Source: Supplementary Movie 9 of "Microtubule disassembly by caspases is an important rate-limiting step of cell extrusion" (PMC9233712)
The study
The authors film the single-layer epithelium of the Drosophila pupal notum (back of the thorax), where dying cells are expelled from the layer (cell extrusion), and ask which cell components change as a cell leaves.

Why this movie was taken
It is part of the basic description of the microtubule network in extruding midline cells. The pupa, about 16 h after pupal formation, has no drug or caspase manipulation listed. It carries Jupiter-GFP (a microtubule-associated protein marking total microtubules) and E-cad-tdTomato (cell-cell junctions, outlining the cells). Left: merge, apparently Jupiter-GFP green and E-cad magenta; middle: E-cad alone; right: Jupiter-GFP alone. The paper's movies are local projections of a few planes near the apical surface. Scale bar 5 µm. There are 61 frames; the related analysis used 1 min per frame, but the printed clock reads 00:00 in both first and last frames, so timing is unsure. The very bright object at the left edge at the start is not identified.

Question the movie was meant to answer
Does the apical microtubule signal change in an extruding cell or its neighbours, and if so, when relative to changes in cell outline?

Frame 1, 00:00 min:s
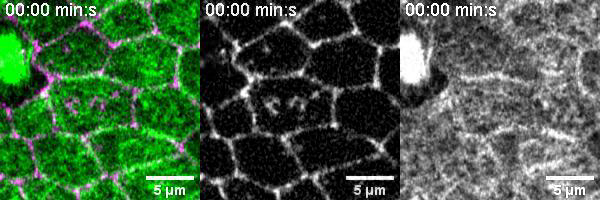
The pupal notum is a one-cell-thick epithelium whose cells are held together near their apical surface by E-cadherin junctions. These junctions transmit the pull of cortical actomyosin, so each outline reflects a balance between a cell's own tension and resistance and those of its neighbours. Just beneath the apical surface lies a microtubule network, marked here by Jupiter-GFP, which in other epithelia supports transport and can help resist compression. In the midline many cells activate caspases, shrink apically and leave basally while neighbours close the gap. The movie asks whether microtubules change in such a cell, or around it, before or after its outline shrinks.

At this moment the sheet is intact: E-cadherin forms continuous polygons, with no tiny or rounded apex. The central cell, probably the one to follow, is still broad and elongated, and Jupiter-GFP fills its apex as a meshwork about as dense as in most neighbours, so its network shows no obvious loss. Brighter Jupiter-GFP bands run along several long cell borders, probably aligned microtubules. E-cadherin also sits in clusters inside the central cell, possibly endocytic vesicles or apical membrane folds; one frame cannot tell whether they relate to extrusion. The intensely Jupiter-rich object beside the sheet might be a dividing or sensory-lineage cell, but remains unidentified.

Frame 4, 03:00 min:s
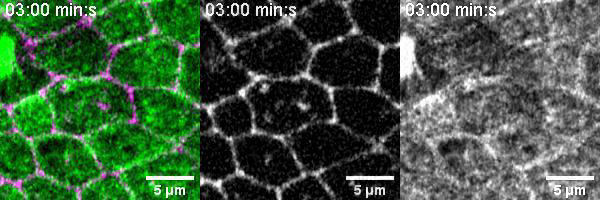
The sheet keeps its mechanical balance over these three minutes. E-cadherin contacts stay continuous and the central cell keeps roughly the same apical area, its upper border only bowing outward a little, so constriction has not visibly begun.

Its Jupiter-GFP meshwork also persists without a sustained loss. Bands along borders and dark patches in neighbouring cells come and go from minute to minute, which fits microtubules rearranging, or moving in and out of the few projected planes. The small neighbour beside the central cell is the exception. Its apical Jupiter-GFP rises and stays high, strongest under its border with the dark cell next to the very bright object. This could be local microtubule enrichment or a change in apical height, and nothing yet ties it to extrusion.

The central cell's E-cadherin clusters change shape and position every minute, so they are mobile, as vesicles or shifting membrane folds would be. Fainter spots in other cells argue against their being specific to extrusion.

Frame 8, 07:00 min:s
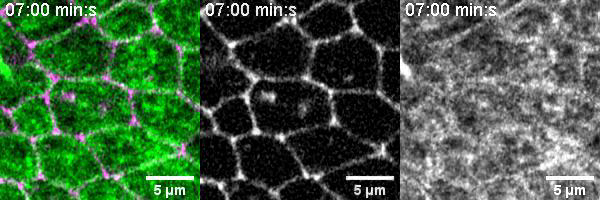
The central cell still holds its place in the sheet while its apical microtubules begin to thin slightly. Its E-cadherin outline keeps about the same area, and the upper border that had bowed outward is flat again by 6–7 min, so that bulge was a passing shift in tension rather than the start of constriction. Its Jupiter-GFP meshwork grows patchier and, by 5–7 min, is about 15% dimmer than in the surrounding cells, which it matched at the start. A modest net loss of apical microtubules would fit, as would a small change in apical height. The E-cadherin clusters keep moving and changing shape, and one is now large and bright.

The small neighbour's Jupiter-GFP enrichment was temporary: it stays high through about 6 min, then drops close to its surroundings by 7 min, with at most a slight reduction in apical size. This points to network turnover or changing apical height rather than commitment to extrusion.

Beside the sheet, the Jupiter-rich object shrinks while the dark cell next to it fills with Jupiter-GFP. If the two belong together, a cell rebuilding its interphase network after mitosis would fit, but the object could simply be leaving the imaged planes.

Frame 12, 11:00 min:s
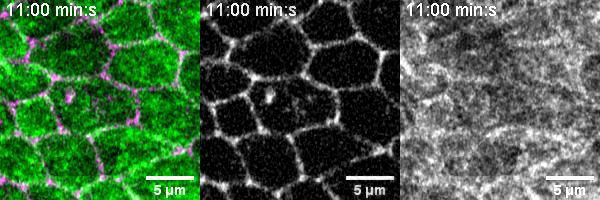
The central cell may be losing apical microtubules before its outline changes. Its Jupiter-GFP falls to about three quarters of the level in the cells beside it at 8 min and again at 10–11 min, while its E-cadherin contour stays closed and keeps roughly the same area. The signal partly recovers at 9 min, and the cell above, which is not constricting either, has been darker still from the start, so low signal alone does not mark commitment to extrusion. Fewer microtubules or a small change in apical height would both fit.

The neighbour below, on the side away from the small neighbour, keeps a peripheral pattern that it has carried since the first minutes. At 9–11 min Jupiter-GFP still concentrates along its border with the central cell and into its pointed end, leaving a darker interior, probably because microtubules gather near the cortex. As it was there before the central cell dimmed, it need not be a response to that cell.

In the central cell, one E-cadherin cluster opens into a curved shape at 9 min and disperses into faint specks by 11 min, while the other stays compact and bright, consistent with remodelling vesicles or membrane folds.

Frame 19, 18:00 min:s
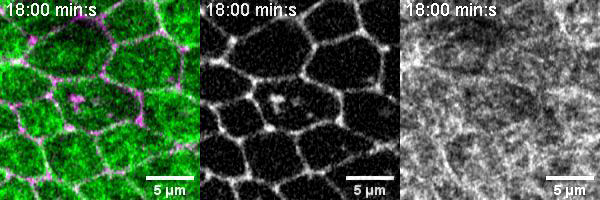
The central cell keeps a thinner apical microtubule network than the cells beside it, still without clear constriction. Jupiter-GFP rebounds for single minutes at 13 and 16 min but otherwise stays near three quarters of their level. At 16 min other cells, including the dim cell above, brighten too, so that rebound may partly reflect the imaged planes rather than regrowth. By 17–18 min the loss is deepest in the half away from the small neighbour, while signal remains along the upper border and in the other half. Local depolymerisation would fit, as would microtubules shifting toward the cortex or out of the projected planes. The cell above stays darker still without shrinking.

The E-cadherin outline remains closed. Its area dips by about a tenth at 15–16 min and recovers by 17 min, a fluctuation rather than commitment to constrict.

The cortical pattern in the neighbour below fades as its interior refills by 12–14 min, although a border band returns around 16 min.

Inside the central cell, E-cadherin clusters form two curved structures at 14 min, then mostly one bright irregular cluster by 17–18 min. They remain far more prominent here than in most neighbours, which suggests persistent membrane or vesicle remodelling in this cell.

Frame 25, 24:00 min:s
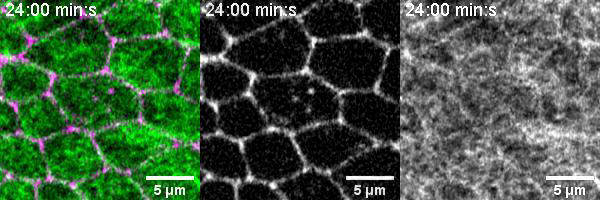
The central cell's apical microtubule depletion persists, with interruptions, and still precedes any clear constriction. In the half away from the small neighbour, Jupiter-GFP is low at 18–19 min, rises across the whole apex at 20 min, then falls again, with the thinning reaching further across the apex at 21–23 min. By 24 min the contrast softens slightly. The rebound at 20 min nearly matches the surrounding cells, but other dim cells brighten then too, so part of it may come from the imaged planes. Partial depolymerisation would fit, as would this apex sinking slightly.

Next to it, the upper neighbour on the far side gains Jupiter-GFP against the shared border from 20 min and keeps it through 24 min. This enrichment is sustained but sits on one side only, so it is not a coordinated response of the surrounding cells. Bands along the border with the cell below come and go.

The E-cadherin outline stays closed with a similar area, so junctional forces remain balanced. Inside, the large E-cadherin cluster splits at 20 min and breaks into small scattered spots from 22 min, consistent with vesicles separating or membrane folds flattening. Faint spots also appear in the cell above, so such remodelling is not unique to this cell.

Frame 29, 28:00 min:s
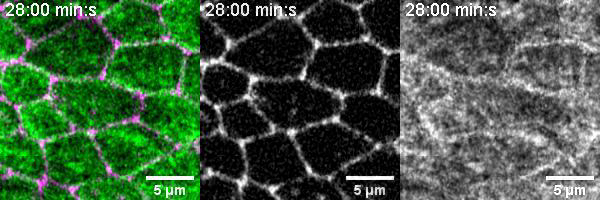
The central cell's apical microtubules stay partly depleted, and its outline flattens a little. Jupiter-GFP is thin across the whole apex at 25–26 min and sinks to a distinct dark patch at the end away from the small neighbour at 27 min. By 28 min meshwork returns over much of the apex, though that end stays dimmer. Repeated loss and regrowth would fit unstable microtubules. The small neighbour brightens in the same minute, and the adjoining cell is also dim where it meets the dark end, so a change in apical height remains possible.

The apex narrows from about 6.1 to 5.4 µm across its short axis between 24 and 28 min and loses about a tenth of its area, while its length hardly changes. It dipped as far at 15–16 min and recovered, and other cells fluctuate as much, so constriction has not clearly begun. The contact with the adjoining cell at the dark end stays close to its earlier length.

At 28 min Jupiter-GFP lines the borders of several cells, including the small neighbour and the upper one on the far side. This suggests cortical microtubules, or slightly different planes, rather than a ring around the central cell. Its E-cadherin clusters have faded to faint specks.

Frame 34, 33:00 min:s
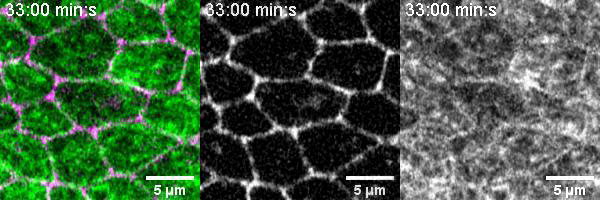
The central cell's apical microtubule depletion has become steadier and now covers most of its apex, while constriction is still not clear. Jupiter-GFP is lowest at the end away from the small neighbour at 29–30 min, and by 31–33 min most of the interior stays darker than the cells beside and below it, at about 70% of their level. The adjoining cell at the far end dims near the shared contact at 30 min and then refills, which weakens a shared shift in apical height as the cause. Net depolymerisation or loss of apical anchoring is more likely, although the cell above also stays rather dark without shrinking.

The E-cadherin contour remains closed and holds the slightly flatter shape reached by 28 min, about 10% smaller than its earlier average, without shrinking further. The end contact is straight and no shorter, so junctional forces are balanced again at this size.

In the upper neighbour on the far side, Jupiter-GFP recurs along its border with the central cell and forms a bright focus at 33 min, perhaps local bundling. E-cadherin clusters reappear weakly inside the central cell from 31 min, so its membrane or vesicle remodelling has resumed.

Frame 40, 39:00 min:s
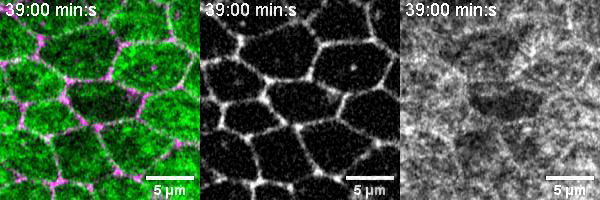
The central cell now begins constricting, after its apical microtubules had already thinned and as they thin further. Its E-cadherin contour holds at about 39 µm² until 36 min, then loses a fifth of that by 39 min, shortening along the long axis by about 1 µm while staying closed and polygonal. Jupiter-GFP slips below its 31–33 min level at 35–36 min, recovers for one minute, and by 38–39 min falls to about half the level of the surrounding cells, making this apex the darkest in view. So the latest drop and the shrinkage overlap, on top of an earlier, slower loss. In the pupal notum, caspase-driven microtubule disassembly has been reported to make cells more deformable and help start extrusion (PMC13687027), and net disassembly fits here, though withdrawal of the network below the imaged planes could look similar. Order alone does not show that the loss drives the shrinkage, and the cell above is also dim without comparable constriction.

In the upper far-side neighbour, a dense Jupiter-GFP band peaks at 38 min and frays into fine strands by 39 min. It lies mainly against the cell above, so it probably reflects that neighbour's own microtubule bundling rather than a ring closing around the central cell.

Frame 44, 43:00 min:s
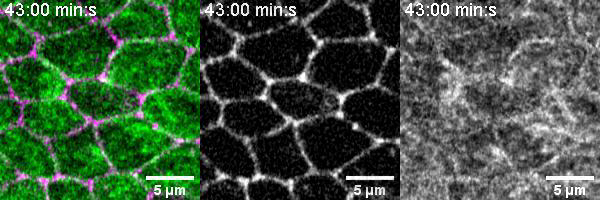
The central cell keeps a reduced apical microtubule network while its apex goes on shrinking. Its E-cadherin contour loses about another sixth of its area by 43 min and narrows across its short axis from about 4.8 to 4.1 µm, remaining closed and tapering toward the end away from the small neighbour. Its contact with the lower neighbour nearest the small one shortens to about 1 µm, so that cell is being squeezed off the apex. Jupiter-GFP partly recovers at 40 min, thins again at 41 min, then rises at 42–43 min to about the level of the dim cell above, so the extreme depletion at 39 min was not a stable endpoint. Incomplete regrowth against net disassembly would fit, as would a small change in apical height.

At the tapering end, E-cadherin clusters resolve into a ring about 1.5 µm across by 42–43 min. It could be a large endocytic compartment or an apical membrane fold, perhaps handling membrane made surplus as the apex shrinks.

Neighbours begin to gather Jupiter-GFP close to the shrinking apex. The cell above the small neighbour does so strongly at 42–43 min, and the adjoining cell at the opposite end does so from 41 min, while the lower neighbour being squeezed off stays dim. The enrichment is therefore patchy, not an encircling response.

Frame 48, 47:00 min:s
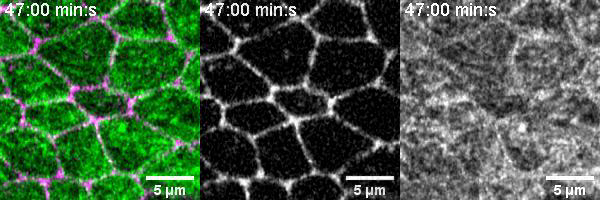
The central cell is now clearly constricting, with its apical microtubules still depleted. Its apex loses about 40% of its area between 43 and 47 min, from about 25 to 16 µm², at a fairly steady 2–3 µm² per minute, and its long axis shortens from about 8 to 6.5 µm. The end away from the small neighbour draws inward, yet the E-cadherin contour remains unbroken, so the sheet stays sealed as the apex shrinks, probably under actomyosin tension. The lower neighbour nearest the small one now touches it almost at a point, so neighbours are starting to be displaced from the contour.

Jupiter-GFP falls to about half the level of the surrounding cells at 44 min, recovers in part at 45 min, then declines again through 47 min. The cell above is brighter than usual at 44 min, when the central apex is darkest, which makes a shared focus shift less likely to explain the loss. Net disassembly or withdrawal of microtubules from the apex both remain possible.

The E-cadherin ring is gone by 44 min, so it was short-lived; a faint haze remains inside, perhaps crowded membrane or internalised E-cadherin. Jupiter-GFP bands appear along the small neighbour's upper border and between two cells below by 47 min, but do not form a ring around the central cell.

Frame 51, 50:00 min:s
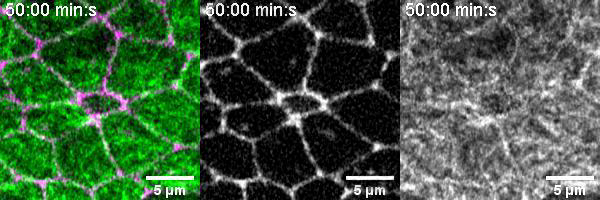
The central cell keeps constricting at a steady pace while its apical microtubule network stays sparse. Its area falls from about 16 to 8.5 µm² between 47 and 50 min, close to the earlier rate of 2–3 µm² per minute, so half of what remained is gone in three minutes and the contour narrows into a small lens. Sustained actomyosin contraction would fit, although myosin is not visible here. The lower neighbour nearest the small one loses its last contact as its corner pulls away to a point, and the contact at the far end shrinks below 1 µm, so neighbours are being shed while the contour stays closed. E-cadherin brightens around the apex, probably because the same adhesion material is packed into a shorter perimeter, though recruitment could contribute.

Jupiter-GFP is uniformly low inside at 48 min, less distinct at 49 min, and confined to a small dark centre at 50 min. The cell above also darkens without constricting, so low signal still does not predict extrusion.

At 50 min, Jupiter-GFP gathers beside the central cell's lower vertex, in the tip of the small neighbour, while the band between two far-side neighbours seen at 48 min has dispersed. Neighbour microtubules may be rearranging locally, but no closed ring forms. E-cadherin spots in several neighbours suggest that internal membrane or vesicle remodelling is not specific to the extruding cell.

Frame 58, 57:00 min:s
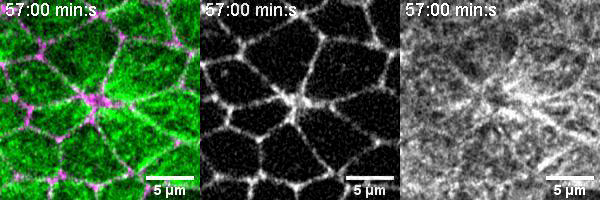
The central cell's apex is almost closed, and its neighbours are taking over its place in the sheet. Its E-cadherin outline still encloses a small opening at 52 min, but by 54–55 min this is largely obliterated, leaving a compact E-cadherin-rich patch that persists to 57 min. Surrounding junctions converge on it as a rosette. On the far side, the upper and lower neighbours gain a short direct contact, 1–2 µm long, from 54 min as the shrinking tip retracts, separating the cell between them from the central apex. Basal exit lies outside these planes.

Jupiter-GFP builds up around the closing apex in two phases. Through 51–56 min it is highest in the tip of the small neighbour and in the cell above it, with intermittent bands in far-side cells from 53 min. By 57 min the far-side cells have thick, roughly radial bundles, with a small dark area remaining at the centre. Microtubules probably realign as these cells stretch inward, though crowding or apical height could contribute. The build-up grows as the apex closes, well after the central cell's earlier depletion, and it looks patchy and radial rather than ring-like.

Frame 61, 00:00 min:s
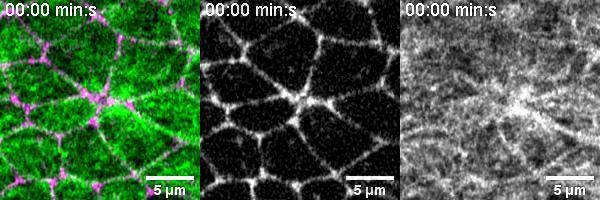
The extruding cell's apex remains a tiny E-cadherin-rich remnant where its neighbours meet, so closure is nearly complete, and the rosette is partly resolving into ordinary junctions. The contact between the upper and lower far-side neighbours persists at about 2 µm. A second direct contact lengthens to nearly 2 µm between the small neighbour and the lower far-side cell, leaving the lower neighbour between them outside the rosette. The remaining cells still converge on the remnant. The clock passes 59:00 and resets, so this last frame is 60 min, which supports one minute per frame.

The most durable microtubule structure now is one thick Jupiter-GFP bundle running outward from the rosette along the border of the lower far-side neighbour; other bands come and go. By 60 min Jupiter-GFP concentrates at that bundle's inner end, against the rosette, and the dark centre is fading. Neighbour microtubules probably extend into the closing space, although crowding or apical height could add signal.

Overall, this cell's apical microtubules thin gradually, with partial recoveries, before its outline constricts and thin further as it does, whereas neighbour enrichment builds late and ends one-sided. That order is compatible with microtubule loss easing constriction but does not prove it.

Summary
In the pupal notum, E-cadherin junctions keep cells attached and under tension while an individual cell shrinks its apex to leave. Microtubules under the apical surface probably help that apex resist compression; in this tissue, caspase-driven microtubule disassembly is reported to promote deformability and the start of extrusion (PMC13687027). At 0 min the central cell is broad, with a Jupiter-GFP meshwork as dense as in most neighbours. The signal drifts down to about three quarters of theirs by 8–11 min and about 70% by 29–33 min, with one-minute rebounds (13, 16, 20, 28 min), some of which other cells share. The apex flattens by about a tenth at 25–28 min and holds. Clear shrinkage starts at 36–37 min as Jupiter-GFP falls to roughly half, then runs at about 2–3 µm² per minute, faster than before from 43 to 50 min, with the contour unbroken, as expected if actomyosin pulls on the junctions (myosin is not labelled). Neighbours are shed in turn, one below by about 50 min and one at the far end by 54 min. By 54–55 min the apex has collapsed to an E-cadherin-rich patch in a rosette. Neighbours then share two new contacts of about 2 µm by 60 min. A remnant persists, and basal exit is not seen.

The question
Partly answered. The extruding cell's apical microtubule signal falls before clear constriction: it matches its neighbours at 0 min and is near 70% of them across a still-broad apex at 29–33 min. It then drops further, to 50–60%, together with the shrinkage from 36 to 39 min, and stays low to about 50 min. So there is an early, gradual loss and a later one concurrent with constriction; no sharp onset can be dated. Jupiter-GFP in the neighbours begins to gather patchily beside the shrinking apex at 41–43 min and is strong from about 53 min, first mainly in the small neighbour and the cell above it, then on the far side, without forming a ring. The cell above is dim from the first minute without constricting, and a few projected planes cannot separate disassembly from microtubules moving deeper. One unperturbed cell shows order, not cause.

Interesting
1. The extruding cell carries prominent mobile E-cadherin clusters long before it shrinks (0–21 min), and a ring about 1.5 µm across at 42–43 min. These could be endocytic compartments or apical membrane folds. The clusters are clear, but their link to extrusion is weak because neighbours show fainter spots. Rab5 or Rab7 with a membrane marker, in full z-stacks, would separate the options.

2. The cell above has low apical Jupiter-GFP, about 55–85% of other cells, throughout, yet its apex widens over the first half hour and stays broad to 60 min. Low apical microtubules may be insufficient without caspase activity or contractility, or this apex may sit at a different height. I am fairly sure of the dimness, not of its cause. Longer tracking with a caspase reporter and myosin would test this.

3. The late bundle follows the border of the lower far-side neighbour and ends at the rosette. It could reflect stretch-driven alignment or support for closure. It is clear at 57–60 min, but that border also carried bright bands at times from about 40 min, so how new it is, its owner and its role are open. Mosaic microtubule labelling with EB1 imaging would show which cell builds it, and local depolymerisation would test whether closure needs it.

